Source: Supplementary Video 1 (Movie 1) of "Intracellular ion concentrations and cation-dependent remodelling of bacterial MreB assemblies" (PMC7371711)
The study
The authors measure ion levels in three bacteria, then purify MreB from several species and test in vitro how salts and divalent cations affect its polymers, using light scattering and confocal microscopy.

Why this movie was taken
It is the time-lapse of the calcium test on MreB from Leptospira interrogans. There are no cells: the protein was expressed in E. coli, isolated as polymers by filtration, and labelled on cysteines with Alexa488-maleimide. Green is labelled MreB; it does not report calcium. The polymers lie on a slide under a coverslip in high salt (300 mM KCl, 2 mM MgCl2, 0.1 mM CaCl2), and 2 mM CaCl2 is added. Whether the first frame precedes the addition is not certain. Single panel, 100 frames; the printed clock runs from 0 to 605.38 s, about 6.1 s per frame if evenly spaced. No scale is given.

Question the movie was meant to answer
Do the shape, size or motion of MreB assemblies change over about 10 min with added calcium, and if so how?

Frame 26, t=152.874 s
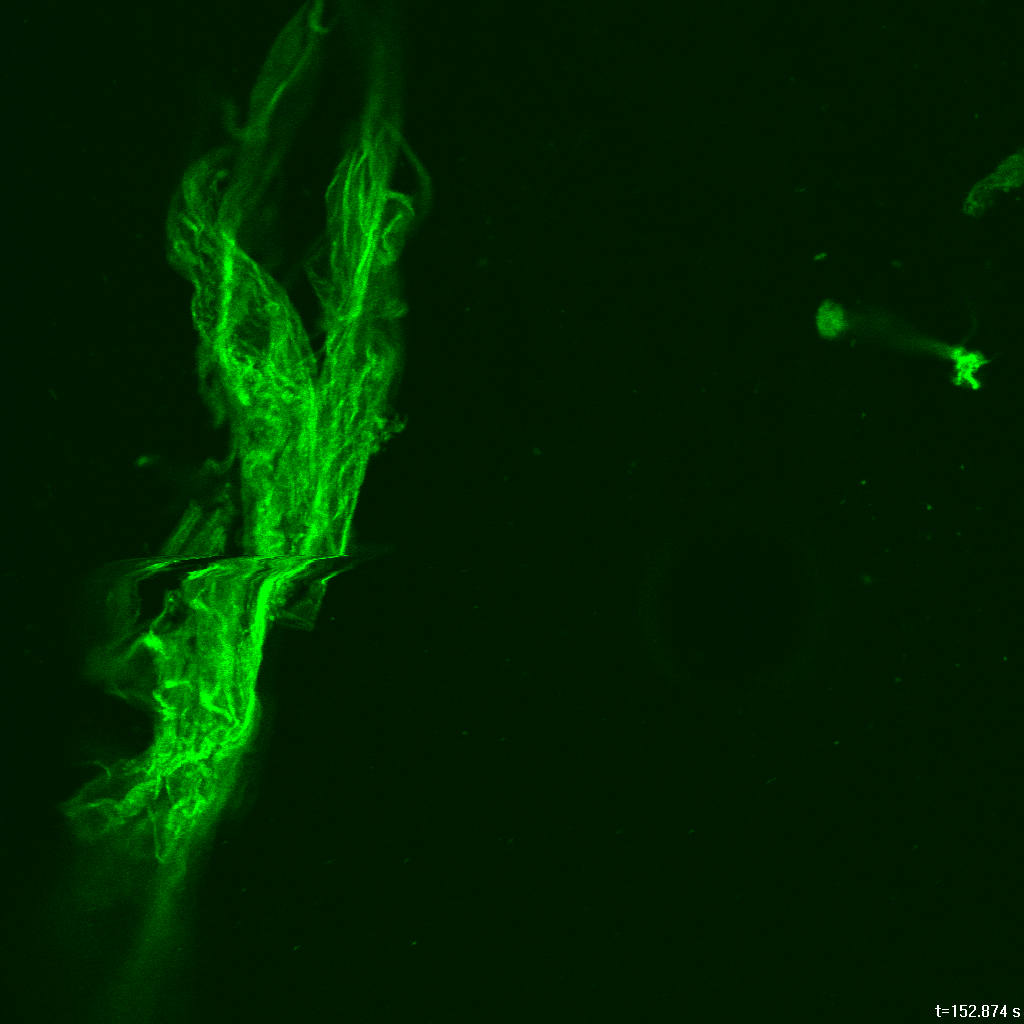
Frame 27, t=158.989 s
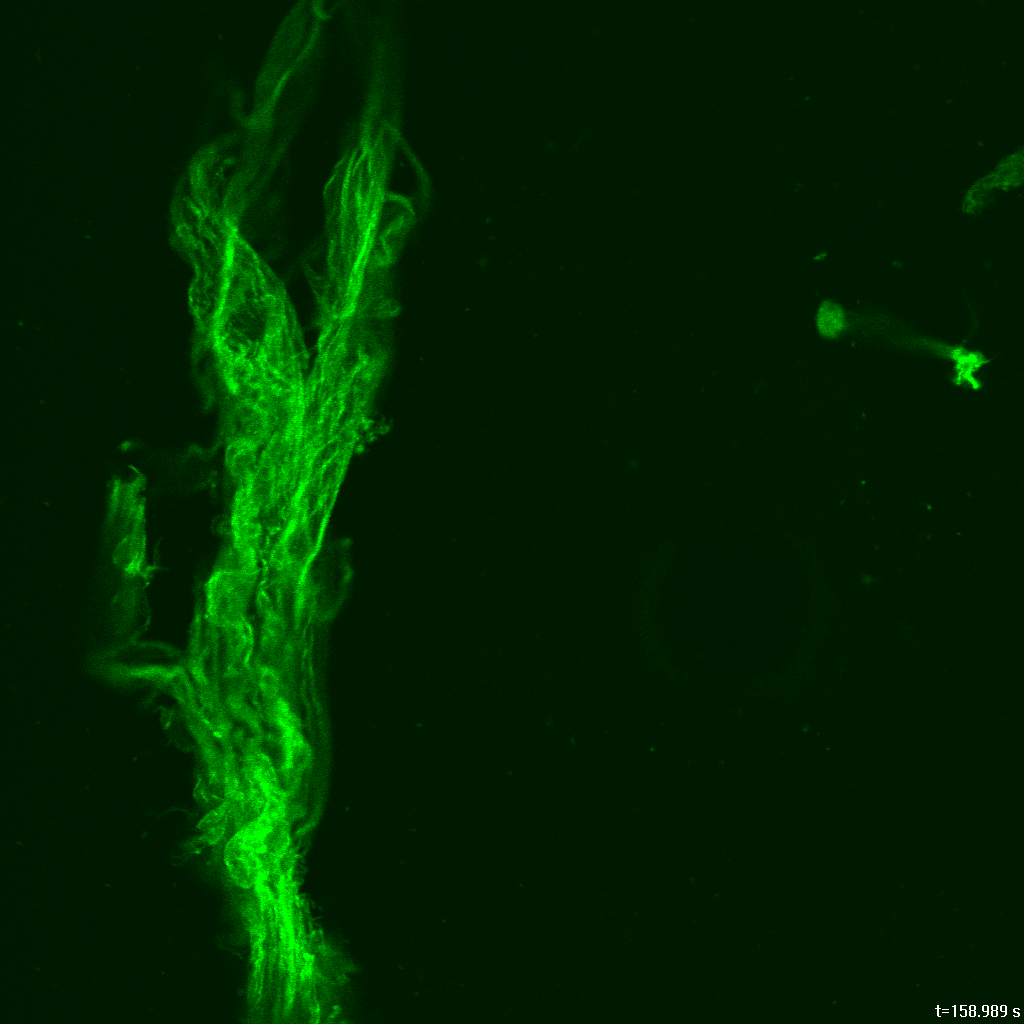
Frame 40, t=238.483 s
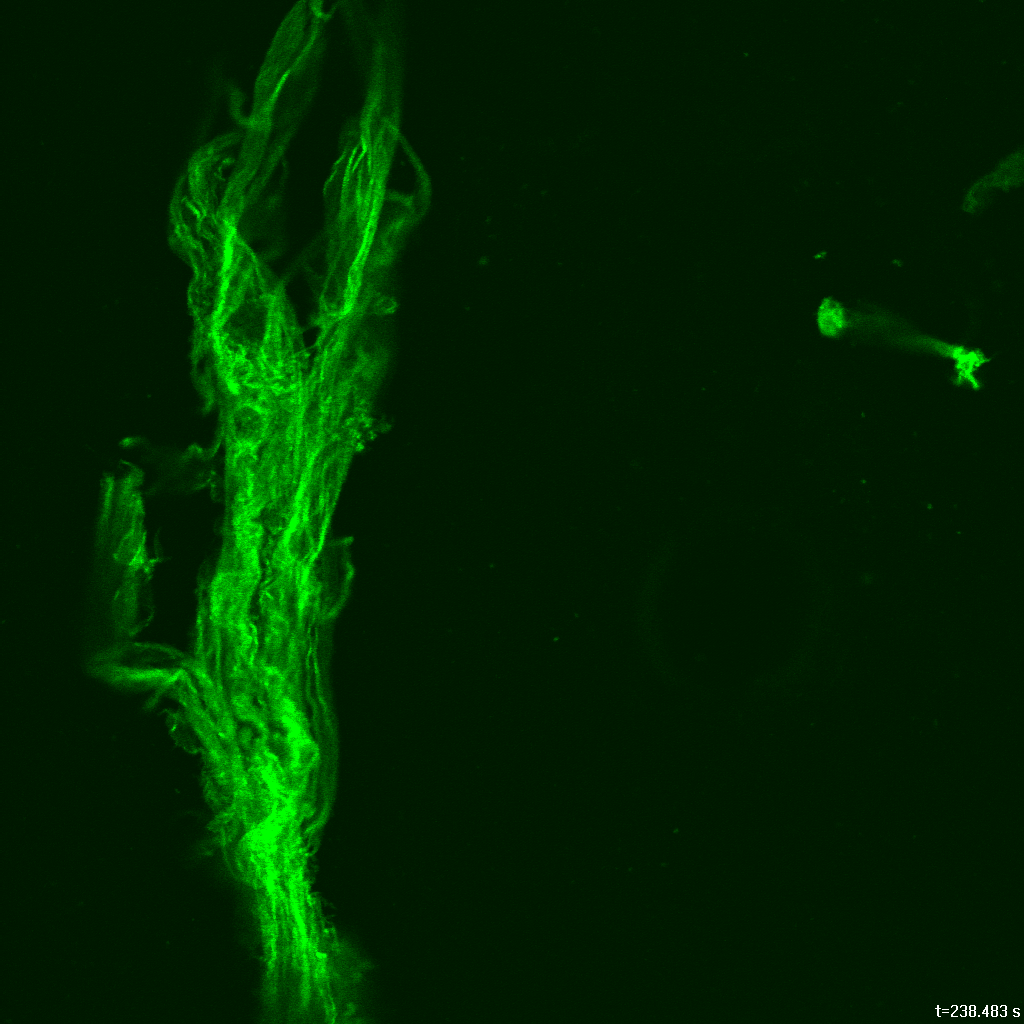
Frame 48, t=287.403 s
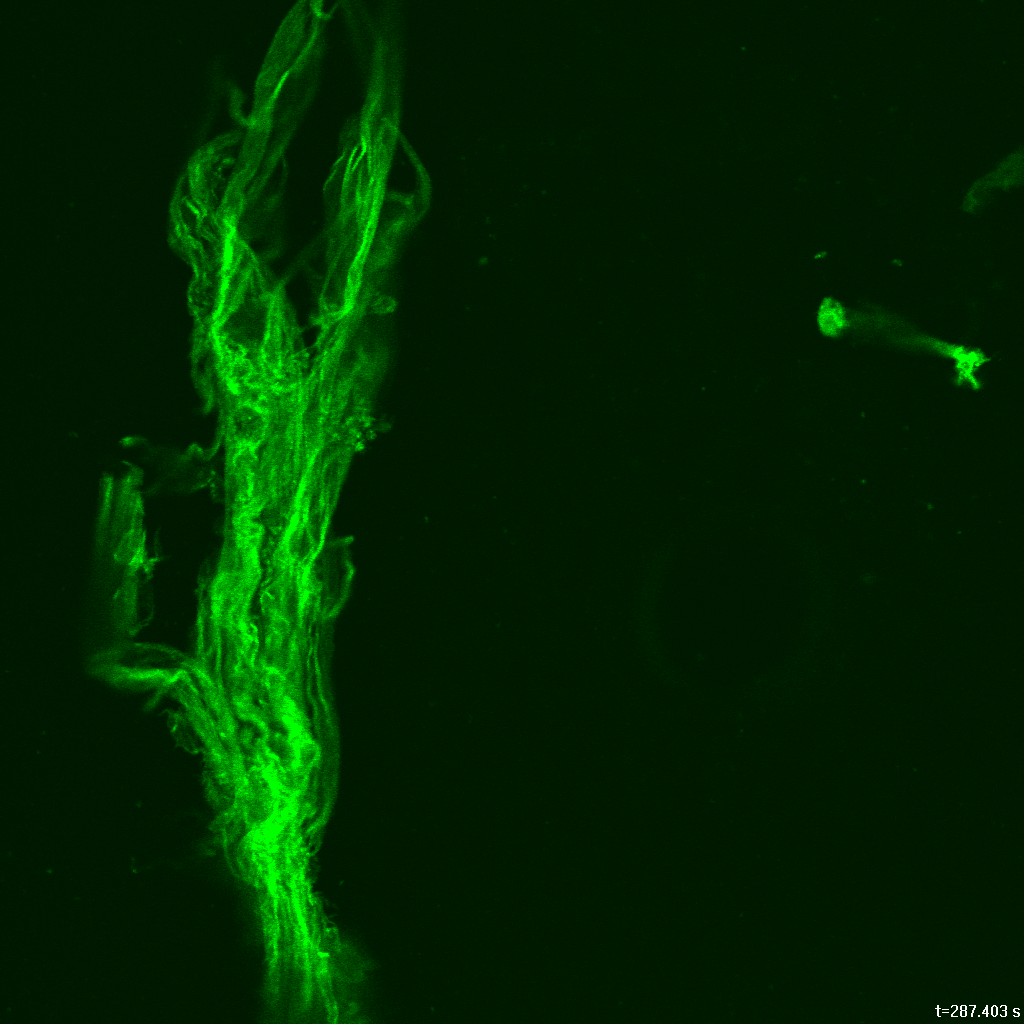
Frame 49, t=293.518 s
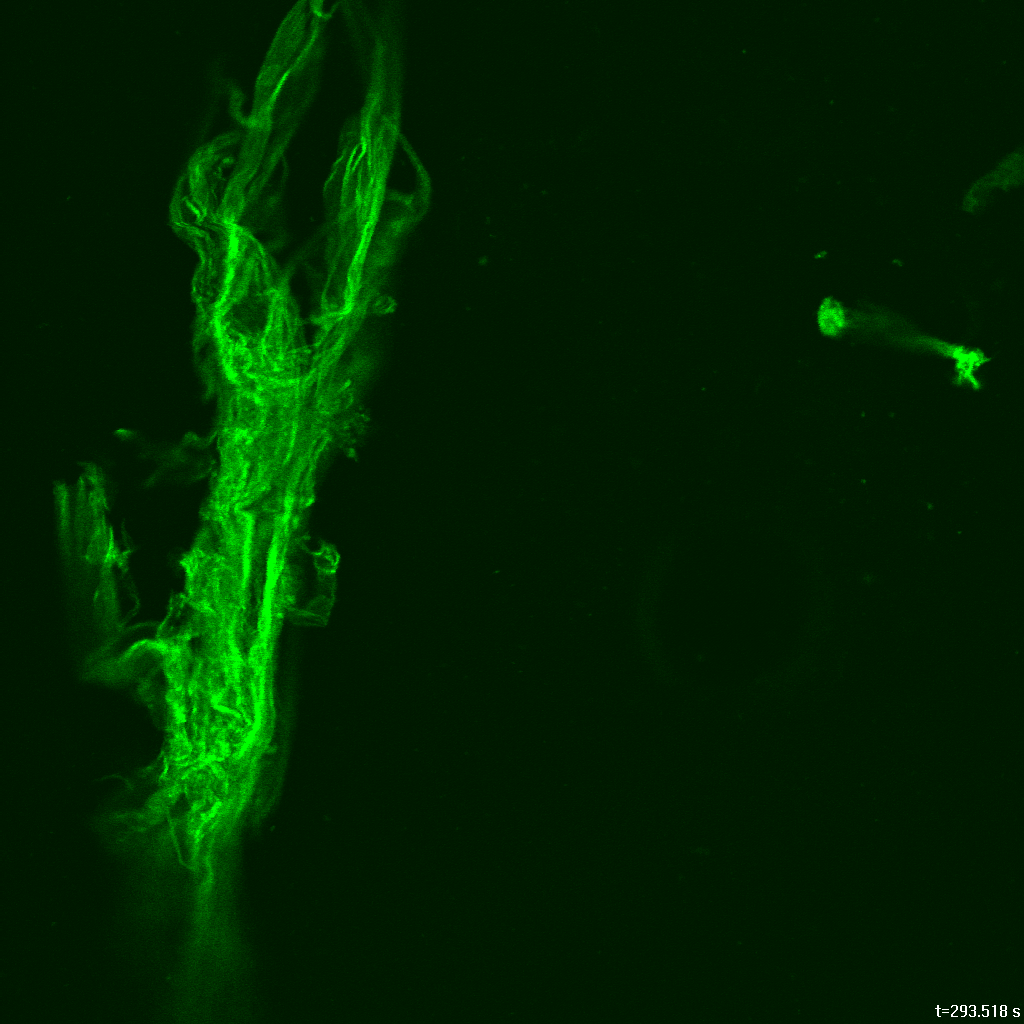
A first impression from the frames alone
The cable revisits one alternate shape, first reversibly and then persistently, as if bistable. At 293 and 336 s the lower cable shows nearly the same arrangement: a bright straight bundle along the far flank, a crumpled flank curl with a faint four-sided flap, and a tail turned aside into haze. At 153 s the displaced part already shows a similar straight flank edge and flap, though the match is less certain. Between these visits the cable returns to the wavy, folded arrangement. The 293 s visit lasts one frame, while the 336 s visit never fully reverses. Returning to the same detailed shape is unexpected if random flow simply deforms a soft tangle. A folded or twisted sheet can have two mechanically preferred shapes and snap between them; applying this to MreB is inference. Something changed between 300 and 336 s, such as a new contact, a larger pull or slow ion-driven stiffening, that let the second shape hold. Rolling about a fixed hinge under repeated pulls is the simpler rival.

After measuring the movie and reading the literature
Protein cable repeats a pose, but not bistable
A large cable of the bacterial protein MreB switches to the same second view three times, twice springing back and once staying, but a view between the two that holds for 30 seconds argues for gradual turning and tilting rather than two snap-fit shapes.

The tests that would establish two stable shapes, namely measured force, depth and hysteresis, cannot be made on this film, and the nearest available test came out against it.

What is seen is solid. In one cable, three switches lead to the same alternate view of the lower part, at 153, 293 and 336 s. Two of three reverse by the next frame; the third lasts to the end, 45 frames. All 31 other frames between 23 and 55 show the primary view (score 1.00 against frame 48), and all 45 frames from 56 fail to match it (at most 0.19). Frame 26 matches frame 49 at 0.86-0.89 and frame 100 at 0.94, with mirror controls at 0.08-0.14. The same flap, streak and tip strand can be picked out by eye. The scan caught two switches in progress, in frames 26 and 49. A fixed object stays still throughout.

What it means: the first frames decide against a simple two-state reading. Once rotated to the same orientation, frames 1 and 6 match the primary reference (0.49, 0.46) and the alternate reference (0.39, 0.30), each well above controls. The cable rests there for about 30 s and then moves through frame 7 into the primary view. Matches to some other members of each group are near control, so this is a partial intermediate. The alternate view is also graded, weakest when the cable is most bent and nearly complete when it relaxes. The tail is hazy in the intermediate and alternate views and sharp in frames 23-55 otherwise. Turning and tilting of an elastic cable through a thin optical section fits best. Against this, the primary view survives a 270 px swing and a small later move changes it, so in-plane position alone does not explain it; tilt is inferred. I put snapping at 5%.

The paper reports none of this. Its Fig 3C draws length arrows on the 0 and 600 s cables, which show different views (inference). Scale within matched cable is 0.98-1.01 up to 287 s, so contraction by then is not seen here; 0.955 from 293 to 605 s may be contraction or tilt. Calcium's role is untested because there is no untreated film. The other two movies are static reconstructions. Elastic recoil of bundles is known for actin. What remains is a caution about reading length from a single plane, and a clear test: fast z-stacks during graded deflection.

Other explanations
1. True snap between two stable shapes, about 5%. For: no intermediate in frames 23-100, a fast jump, and a large swing that leaves the primary view unchanged. Against: frames 1-6 rest in a partly intermediate view; the alternate view is graded; in frames 23-100 the two views occupy separate edge positions (327-454 px against 213-291 px), so no hysteresis is shown. It would need force-deflection data.
2. Optical sectioning alone with no turning, about 5%. For: tail haze. Against: the flank flap changes outline and the cable edge moves 46-87 px at switches.
3. Calcium stiffening or a new contact that holds the last switch, about 5%; it could also act on top of turning. For: 45 frames without return. Against: smaller jumps continue at frames 65-68 and 76; no control.
4. Splice, stage bump or refocus, under 1%: mid-scan tears, running clock and steady object.

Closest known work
Nearest opened: PMC7371711 (source): the same cable, described as shortening and stiffening; new here is only the measured return to one view, its switch times and the intermediate. PMC8376200 (opened in passages): review; depletion-induced actin bundles respond elastically to bending with minimal permanent damage, and divalent ions bundle and stiffen actin: same kind of recoil, other protein. PMC7641798 (opened in passages): B. subtilis MreB sheets and bundles with Mg or Ca, some curved or twisted; the passages read describe no repeated pose. Not opened, search openings only: PMC6687827 (frustrated ribbons), PMC10279915 (Spiroplasma MreB5 sheets), PMC7075873 (MreB filament twist), PMC8896829 (bistable fly epithelium).

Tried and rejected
My first report called frames 1-22 a third face. That was an error: the search window was too small. With a wider one, frames 22 and 7 match primary at 0.92 and 0.62, and frames 1 and 6 are intermediate. I also withdrew the claim that the view depends only on lateral position: primary frames reach far to the right and the intermediate lies there too. Best NCC with free placement had a floor of 0.53-0.65 and was replaced by transform coherence. One run gave no output. Speck counts as a flow test gave no clear signal and had no positive control, so flow is untested. An early wide search of frame 1 failed on the lower band (0.08) and improved after turning the frame first. Literature searches found no switching MreB cable.

